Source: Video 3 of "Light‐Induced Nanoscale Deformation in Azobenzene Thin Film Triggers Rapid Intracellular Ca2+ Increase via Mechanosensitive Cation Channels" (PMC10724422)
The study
The authors grow a layer of MDCK II dog kidney epithelial cells on a fibronectin-coated, roughly 250 nm thick film of azobenzene glass (DR1-glass). Scanning a 488 nm laser over chosen regions moves the film material at the nanoscale beneath the cells. They test whether and how cells sense this, using drugs and knockout cells.

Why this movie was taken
It is the normal-condition (no drug) example for the "multiline" stimulation, in which the laser scans 15 narrow rectangles (3 × 5, each 1.4 × 80 µm) under the cells. The rectangles are not drawn in the frames shown. All cells express the red calcium sensor jRCaMP1b, shown in grey (brighter when cytosolic calcium rises); expression level varies between cells. One confocal plane, focused in the cells about 1.5 µm above the film; about 1.23 s per frame, clock 0 to 135.3 s. Scale bar 20 µm. The protocol records 10 baseline frames before stimulation, but the exact stimulation frame, laser intensity and number of scans are not stated for this file.

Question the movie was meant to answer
Does cytosolic calcium in the cells change when the material beneath them is moved, and if so, in which cells, when and for how long?

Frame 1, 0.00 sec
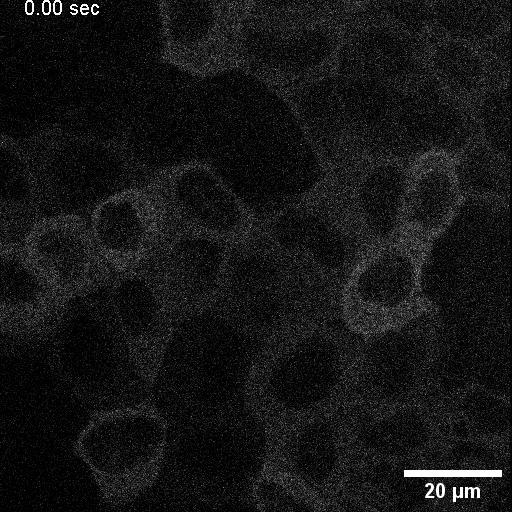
These MDCK II cells form an epithelial sheet, joined to one another by cell-cell junctions and gripping the fibronectin-coated film through integrin adhesions that connect to actin. Epithelial cells normally hold cytosolic calcium near 100 nM, thousands of times below the level outside, by pumping it out across the plasma membrane and into the ER. Opening channels in either membrane can therefore raise it within seconds. In other epithelia, force can open mechanosensitive channels such as Piezo1, and ER release through IP3 receptors can amplify the signal or help it spread to neighbours. The experiment asks whether shifting the film beneath the adhesions is enough to trigger such a rise.

At time zero, in the protocol's baseline period, the layer appears to be at rest. jRCaMP1b is dim throughout and no cell stands out with a strong calcium signal. The sensor fills the cytoplasm and is largely absent from the nuclei, so cells appear as faint rings around dark ovals. A few cells are somewhat brighter, probably because they express more sensor, although one frame cannot separate expression from resting calcium. The large dark areas are probably weakly expressing cells, but gaps in the layer cannot be excluded. Each cell must therefore be judged against its own baseline.

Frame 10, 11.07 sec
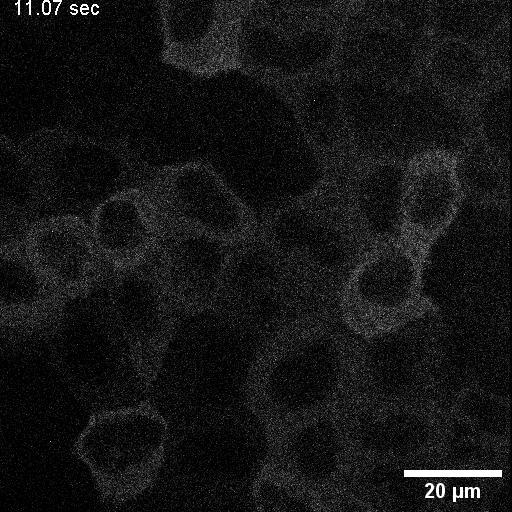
The layer remains at rest, as expected if this is still baseline: at about 1.23 s per frame, this is the tenth frame, the last that the protocol records before stimulation. Nearly all cells hold their jRCaMP1b signal within frame-to-frame flicker, so pumps and leaks are probably balancing at a steady low cytosolic calcium. The brighter cells at the start are mostly the same ones now, which fits differences in sensor expression better than brief calcium transients.

One possible exception is the cell at the upper edge of the field, beside the large dark area. Its cytoplasm brightens modestly over the last few seconds, without a sharp spike or any clear spread to its neighbours. This could be a small spontaneous calcium rise, but a slight shift in cell shape or focus could also bring more sensor into the plane. If stimulation has not begun, film movement cannot explain it, and later responses must exceed this background variation.

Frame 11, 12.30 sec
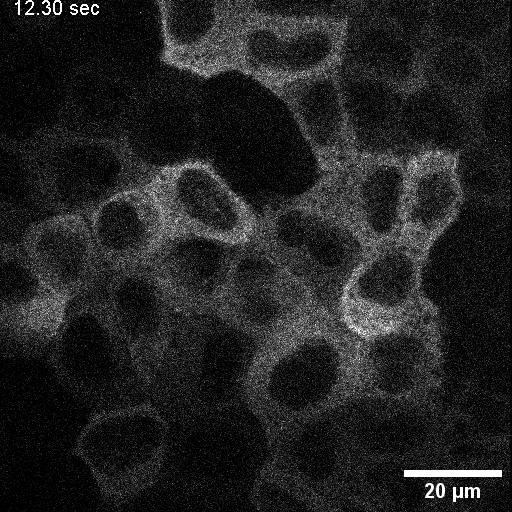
Calcium has risen in many cells at once, within a single frame interval. This is the first frame after the planned ten-frame baseline, so film movement is the likely trigger, although the scan itself is not shown. The responders form one connected patch: jRCaMP1b reaches about 2.5 to 2.9 times baseline in the upper-edge cell, the cell bordering the dark oval and the large cell below the middle, about twice baseline in the right-hand pair and at the left field edge, but only about 1.5 times in the small round cell left of centre, the wedge-shaped cell and the upper-left cell. The ring-shaped cell near the lower edge and the weak cells at the lower right stay at baseline. That sharp border, with cell outlines in place, argues against a general focus or illumination change.

No wave crossing from cell to cell is resolved, so many cells were probably stimulated directly, unless the clock omits a pause for scanning. Mechanosensitive channels, ER release or both could supply the calcium. Local heating or light stress remain alternatives, but jRCaMP1b itself does not photoswitch under blue light (PMC4846379).

Faint cells now appear in part of the large dark area, confirming weak expression there; the oval remains a non-expressing cell or a gap.

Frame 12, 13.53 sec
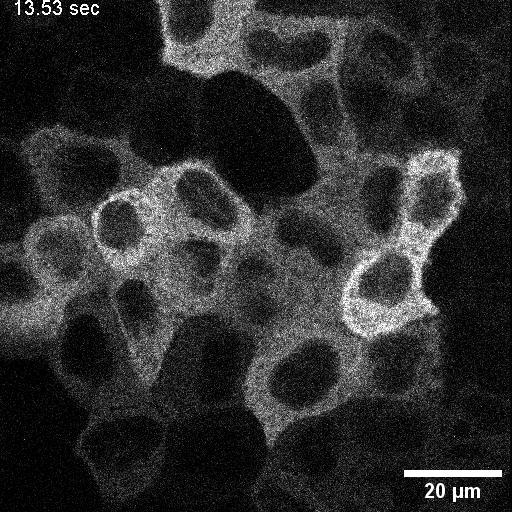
The calcium response is still building in almost every responding cell, but at different rates. jRCaMP1b climbs to about 3.0 and 3.6 times baseline in the two adjoining cells beside the dark area on the right. The small round cell left of centre, the wedge-shaped cell below it and the upper-left cell, which had only begun to rise a frame ago, jump to about 3.3 to 3.6 times. The upper-edge cell and the cell bordering the dark oval also gain, the latter from about 2.9 to 3.6 times. The round cell nearer the left edge lags at about 2.6 times, and the weakly labelled cell just above the ring-shaped cell now joins clearly. The ring-shaped cell itself still shows no rise.

Continued influx or ER release that amplifies an initial entry could explain the climb; sensor lag may contribute. The slower cells lie next to active ones, so a signal passed through gap junctions or released ATP is possible. Uneven contact with the moving film, or slower release within each cell, would also stagger them. With two frames and no scan map, direct stimulation and relay cannot be separated.

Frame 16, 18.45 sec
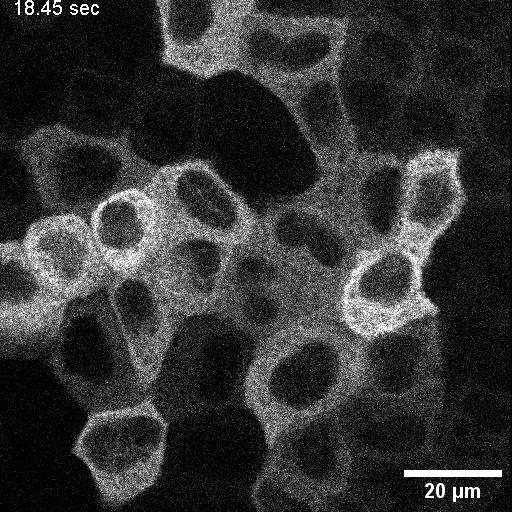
The calcium response is now recruiting cells at the lower border of the active group, while most early responders hold theirs. The ring-shaped cell at the lower left is the clearest case: its jRCaMP1b signal stays near baseline until 14.76 s, then roughly triples over about two frames and nearly levels off by 18.45 s. The round cell on the left and its neighbour at the field edge finish a more gradual climb, and weakly labelled cells at the lower right begin to brighten.

Onset about 3 s after the first responses makes relay more plausible, by IP3 or calcium through gap junctions or by released ATP. A continuous route is available: the weakly labelled cell directly above the late cell had already reached about three times its baseline before the late cell started. ER release could then give the steep rise, which appears throughout the late cell within one frame. The other, very dim neighbour beside it hardly changes, so any relay is not uniform, and slow direct activation remains possible.

The lower cell of the right-hand pair stays high, implying that entry or release still offsets pumping, and the upper one only starts to slip. The faint cell at the upper right has already lost more than half its rise, so clearance probably dominates there.

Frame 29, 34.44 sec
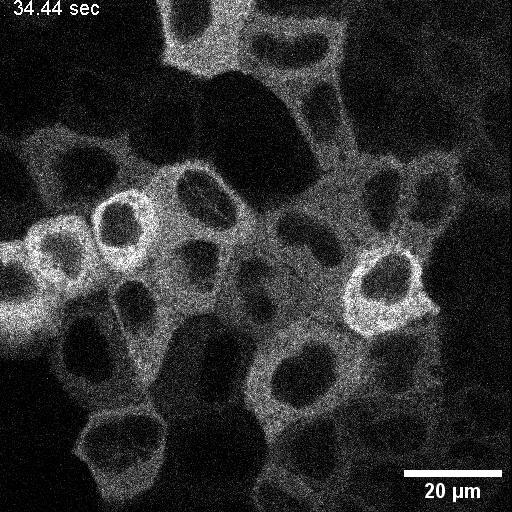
The calcium response finishes recruiting, then moves into recovery, with each cell on its own schedule. The weak cells at the lower right keep rising until about 22 to 26 s, and a faint cell beyond the right-hand pair joins only at about 20 s, reaching about 1.3 times baseline. The upper cell of the pair loses its jRCaMP1b signal steadily, half of its rise by about 26 s and four fifths by 34.44 s, while its neighbours below and to the left stay high. The ring-shaped cell falls to about twice its baseline by 30 s and then stops falling. The faint cell at the upper right returns to baseline by about 24 s. The round cell on the left and those beside it at the field edge remain high.

Falling signal probably means that entry or release has subsided and pumps at the plasma membrane and ER are clearing the cytosol. The persistent cells probably still have continued influx, perhaps store-operated, or ongoing ER release; near-saturated sensor could also hide an early decline. The pair's divergence shows that any coupling between them does not equalise their calcium, though it does not exclude an earlier relay.

The nuclei of several persistent cells also narrow in this plane, by about a fifth in area in the round cell on the left, while those of recovering cells do not. A general focus shift would not be so selective, so these cells may be contracting or their nuclei lifting.

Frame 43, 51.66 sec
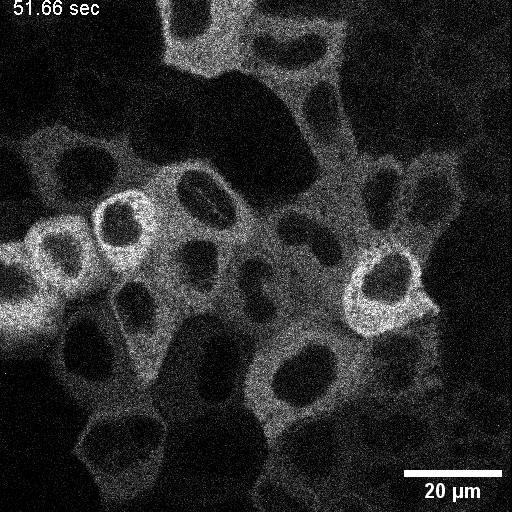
The layer is recovering, but calcium rises a second time in a few cells along its lower border. The ring-shaped cell at the lower left stops falling and jRCaMP1b climbs slightly to a second, smaller peak near 40 s before dropping to about 1.3 times baseline by 50 s. A weak cell at the lower right does the same more clearly, regaining about 0.4 of its baseline signal to peak near 43 s, and its dim neighbour rises faintly with it. The rises stay within single cells while adjoining plateau cells fall, so neither focus nor illumination explains them. Repeated ER release through IP3 receptors is a likely cause; renewed entry or a fresh ATP signal could also do it. The lower-right pair's matching time leaves room for a signal shared between them.

By contrast, the small round cell left of centre and the remaining bright cell of the right-hand pair stay high almost 40 s after onset, at about 3.8 and 3.5 times baseline, and are only starting to decline. jRCaMP1b loses half its signal within about a second after activity stops in neurons (PMC4846379), so slow sensor release is unlikely to explain this plateau. Pumping there is probably nearly balanced by continued entry or ER leak, although near-saturated sensor could hide a partial fall.

Relief written in this kind of azobenzene glass normally persists after illumination (PMC11935986). If that holds here, the recovering cells either respond to movement rather than lasting shape, or adapt, for example by channel inactivation. The scan's end is not shown, so this remains a guess.

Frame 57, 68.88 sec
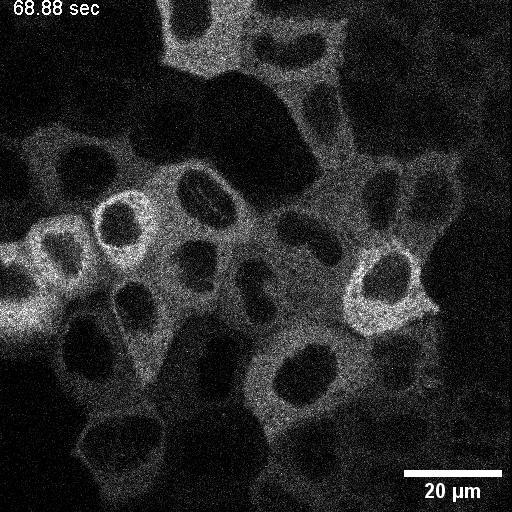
The layer is still recovering, now slowly, and the cells that held a plateau are coming down too. jRCaMP1b falls modestly, from about 3.8 to 3.4 times baseline in the small round cell left of centre and from 3.5 to 3.3 times in the bright right-hand cell, with a smaller fall at the left field edge and no abrupt step. Cells that never responded or have already recovered stay level, so bleaching is small, although sensor holding calcium absorbs more light and could bleach somewhat faster.

Pumping probably now slightly exceeds the remaining entry or ER leak in the plateau cells. If their sensor was near saturation, calcium itself may have started falling earlier.

The ring-shaped cell at the lower left interrupts its fall with one more small rise near 57 s, then settles close to baseline. Its three peaks, near 19, 40 and 57 s, come about 20 s apart and shrink each time. In other cells, sustained IP3 signalling can drive repeated calcium spikes; a damped series like this fits stimulation that is fading, though one cell and a weak third peak make that tentative. No cell newly joins.

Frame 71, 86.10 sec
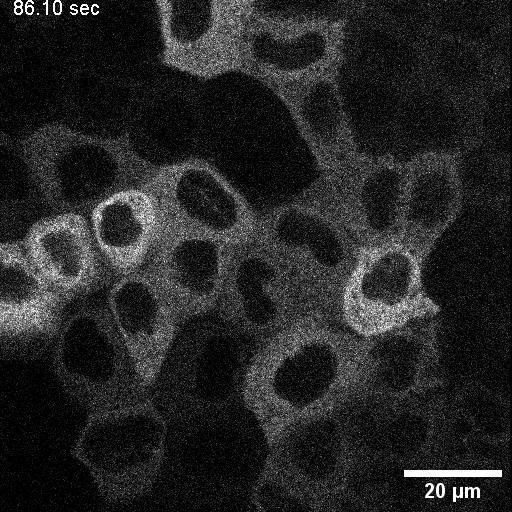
The layer continues the same slow recovery, without a large new response or spread between cells. jRCaMP1b drifts down by roughly a tenth in the small round cell left of centre, at the field edge beside it and in the bright right-hand cell. These cells still stand at about three times their baseline or more some 74 s after onset, so their cytosolic calcium has not returned to rest.

Such a long tail means that clearance only slightly outpaces the remaining supply. Besides continued entry or ER leak, mitochondria could contribute: in other cells they take up calcium during a large rise and release it slowly afterwards. The sensor reports only the net result, so these sources cannot be separated here. Cells that never responded, or had recovered, stay level over the same interval, so bleaching explains little of the decline.

The upper cell of the right-hand pair, which recovered early, brightens weakly and briefly, by about a tenth near 76 s, while both neighbours keep falling. A weak cell at the lower right also creeps up. These are probably small, isolated calcium rises in cells whose main response is over.

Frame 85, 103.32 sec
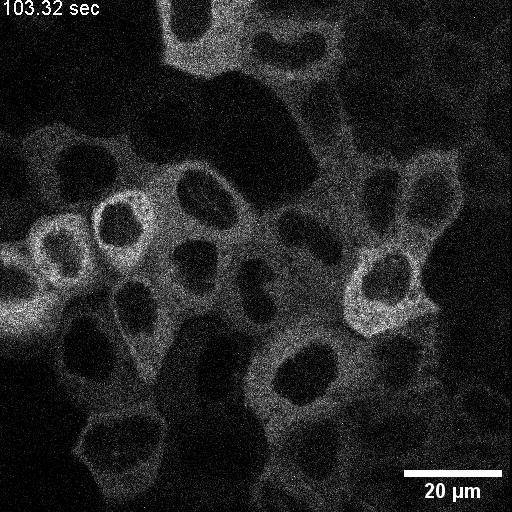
The layer stays in its slow recovery, and calcium handling still differs from cell to cell. jRCaMP1b drifts down in the bright right-hand cell, in the weaker cells across the middle and by a similar fraction in the small round cell left of centre; the round cell nearer the edge loses least. About 90 s after onset these bright cells remain at about 2.7 to 3.3 times baseline, so a small continuing entry or leak probably still nearly matches pumping.

The upper cell of the right-hand pair, the one that recovered early, rises again. Its cytoplasm gains about 0.2 of its baseline signal, peaking near 97 s. Bleaching cannot cause a gain. Its nuclear outline keeps nearly the same size, the gain covers the whole cytoplasm and the cells touching it keep falling, so a weak secondary calcium rise is more likely than a focus or shape change. The ring-shaped cell at the lower left and a cell at the bottom edge also rise slightly, each by a similar or smaller fraction. Renewed entry or a little ER release could produce such rises. They stay small and separate, so they do not amount to a second response of the layer.

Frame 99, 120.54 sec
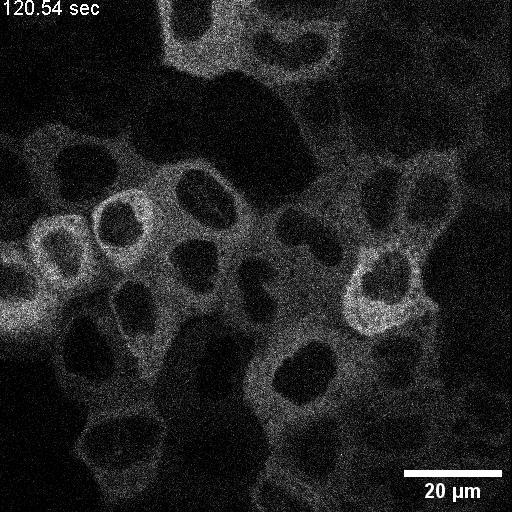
The layer is still recovering slowly, and no signal visibly passes from cell to cell. jRCaMP1b slips by roughly a tenth in the small round cell left of centre, the round cell beside it and the field edge. The bright right-hand cell nearly holds its level. About 108 s after onset these cells still stand at about 2.4 to 3 times their baseline, so pumping probably outpaces the remaining entry or ER leak only slightly.

The upper cell of the right-hand pair fades back, ending a weak rise that lasted about 20 s from start to finish. A gain that builds, peaks and decays within one cell looks like a small calcium transient rather than drift. The ring-shaped cell's small rise also subsides, while the cell at the bottom edge begins another. Such low, unsynchronised rises suggest that release or entry still flickers in cells whose main response has ended.

The cell at the upper edge also dims a little. Cells that never responded hold steady, so these losses are probably mostly real calcium clearance rather than bleaching, although sensor with calcium bound could bleach faster.

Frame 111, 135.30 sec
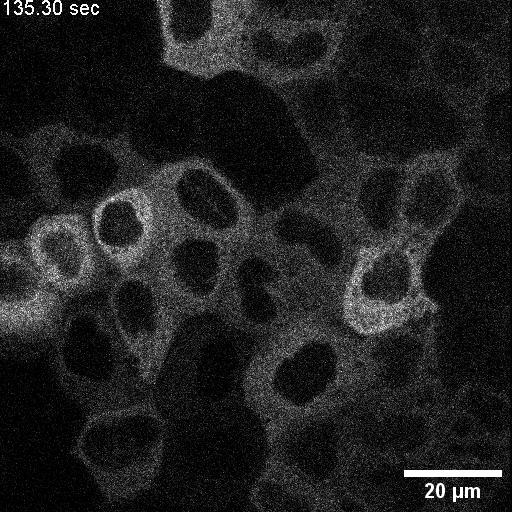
The layer ends the movie still in its slow recovery. jRCaMP1b slips slightly in the bright right-hand cell, the small round cell left of centre and several weaker cells. About 123 s after onset the brightest responders still stand at about 2.4 to 2.9 times baseline, keeping roughly half of their rise, so a small entry or leak probably continues to offset pumping. Cells that never responded end within about a tenth of their starting signal, so bleaching is a minor part of the decline.

Two small isolated rises occur in this interval. A dim cell at the lower right brightens by about 15% near 126 s and is back by about 133 s, and the cell at the bottom edge peaks near 124 s before fading. Neither spreads visibly.

The movie therefore shows one abrupt rise in many cells, recruitment of others over the next few seconds, and recovery ranging from about 10 s to beyond the recording, with weak repeat rises in a few border cells. The timing fits a response to film movement, but without the scan positions and a control for light or heat, this movie alone cannot establish the trigger, or separate channel entry from ER release.

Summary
MDCK II cells keep cytosolic calcium low by pumping it out of the cell and into the ER, so opening channels in either membrane can raise it within seconds. The layer rested from 0 to 11.07 s, apart from a slight rise in the upper-edge cell. At 12.30 s, right after the planned ten-frame baseline, jRCaMP1b rose in one connected patch of cells within one frame interval. Most early responders were near their peak, often 3 to 4 times baseline, by 14.76 s. Border cells joined later: the ring-shaped cell at the lower left about 3 s late, cells at the lower right by 18.45 s and one at the far right at about 20 s.

Recovery then differed between cells. Cells that recovered almost fully lay along the right and lower borders of the patch. The upper cell of the right-hand pair lost four fifths of its rise by 34.44 s, whereas the lower cell and a group on the left stayed high and declined slowly, keeping about half their rise at 135.30 s. No second response of the whole layer appeared, but a few border cells showed smaller repeat rises, clearest at about 40 to 43 s. Supply probably subsided at different rates while pumps cleared the cytosol, with a small entry or leak persisting in the bright cells.

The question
The movie answers this partly. Calcium rises in many cells at the expected stimulation time: compare 11.07 with 12.30 and 13.53 s. Recruitment continues to about 20 s, and the response lasts from about 10 s (faint upper-right cell) to beyond 123 s (135.30 s frame). Unequal gains, a sharp border, late onsets and divergent neighbours argue against a general illumination or focus change, and silent cells show that bleaching is small.

"Which cells" is answered only for those with visible sensor, and without the scan map, touched cells cannot be separated from cells signalled by neighbours. The exact stimulation frame is unstated, but companion movies with thapsigargin, cytochalasin D or Piezo1-knockout cells also begin to rise at frame 11, which supports that timing. Their rises suggest that neither ER stores nor Piezo1 alone is indispensable, though single movies cannot compare strength. Sensor photoswitching is unlikely (PMC4846379). Film movement is the likely trigger, but light and heat need controls outside this movie.

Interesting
1. Adjoining cells in the right-hand pair respond together, but only the upper one recovers early. This could mean weak coupling, or different pumping, store-operated entry or film contact. I am confident of the divergence, not its cause. Block store-operated entry or gap junctions and map adhesions under each cell.

2. The ring-shaped cell at the lower left responds late, after the weak cell touching it has risen, then peaks again near 40 s and faintly near 57 s. A relay by gap junctions or ATP followed by IP3-driven repeats, or slow direct activation, could explain this. I am confident of the delay and the second peak, less of the third, and unsure of the route. Stimulate a single cell, with and without apyrase, gap-junction blockers or an IP3-receptor blocker.

3. Between about 16 and 50 s the nuclei of several persistently bright cells narrow in this plane, by roughly 15 to 30% in area, while nuclei of silent or quickly recovering cells keep their size; two nuclei near the dark oval later widen. Calcium-driven contraction, or local lifting of cells or nuclei, could do this. I am confident that it is not one uniform focus shift, but not that nuclear volume changes. Image nuclei, actin and the film in three dimensions during stimulation, with and without myosin inhibition.

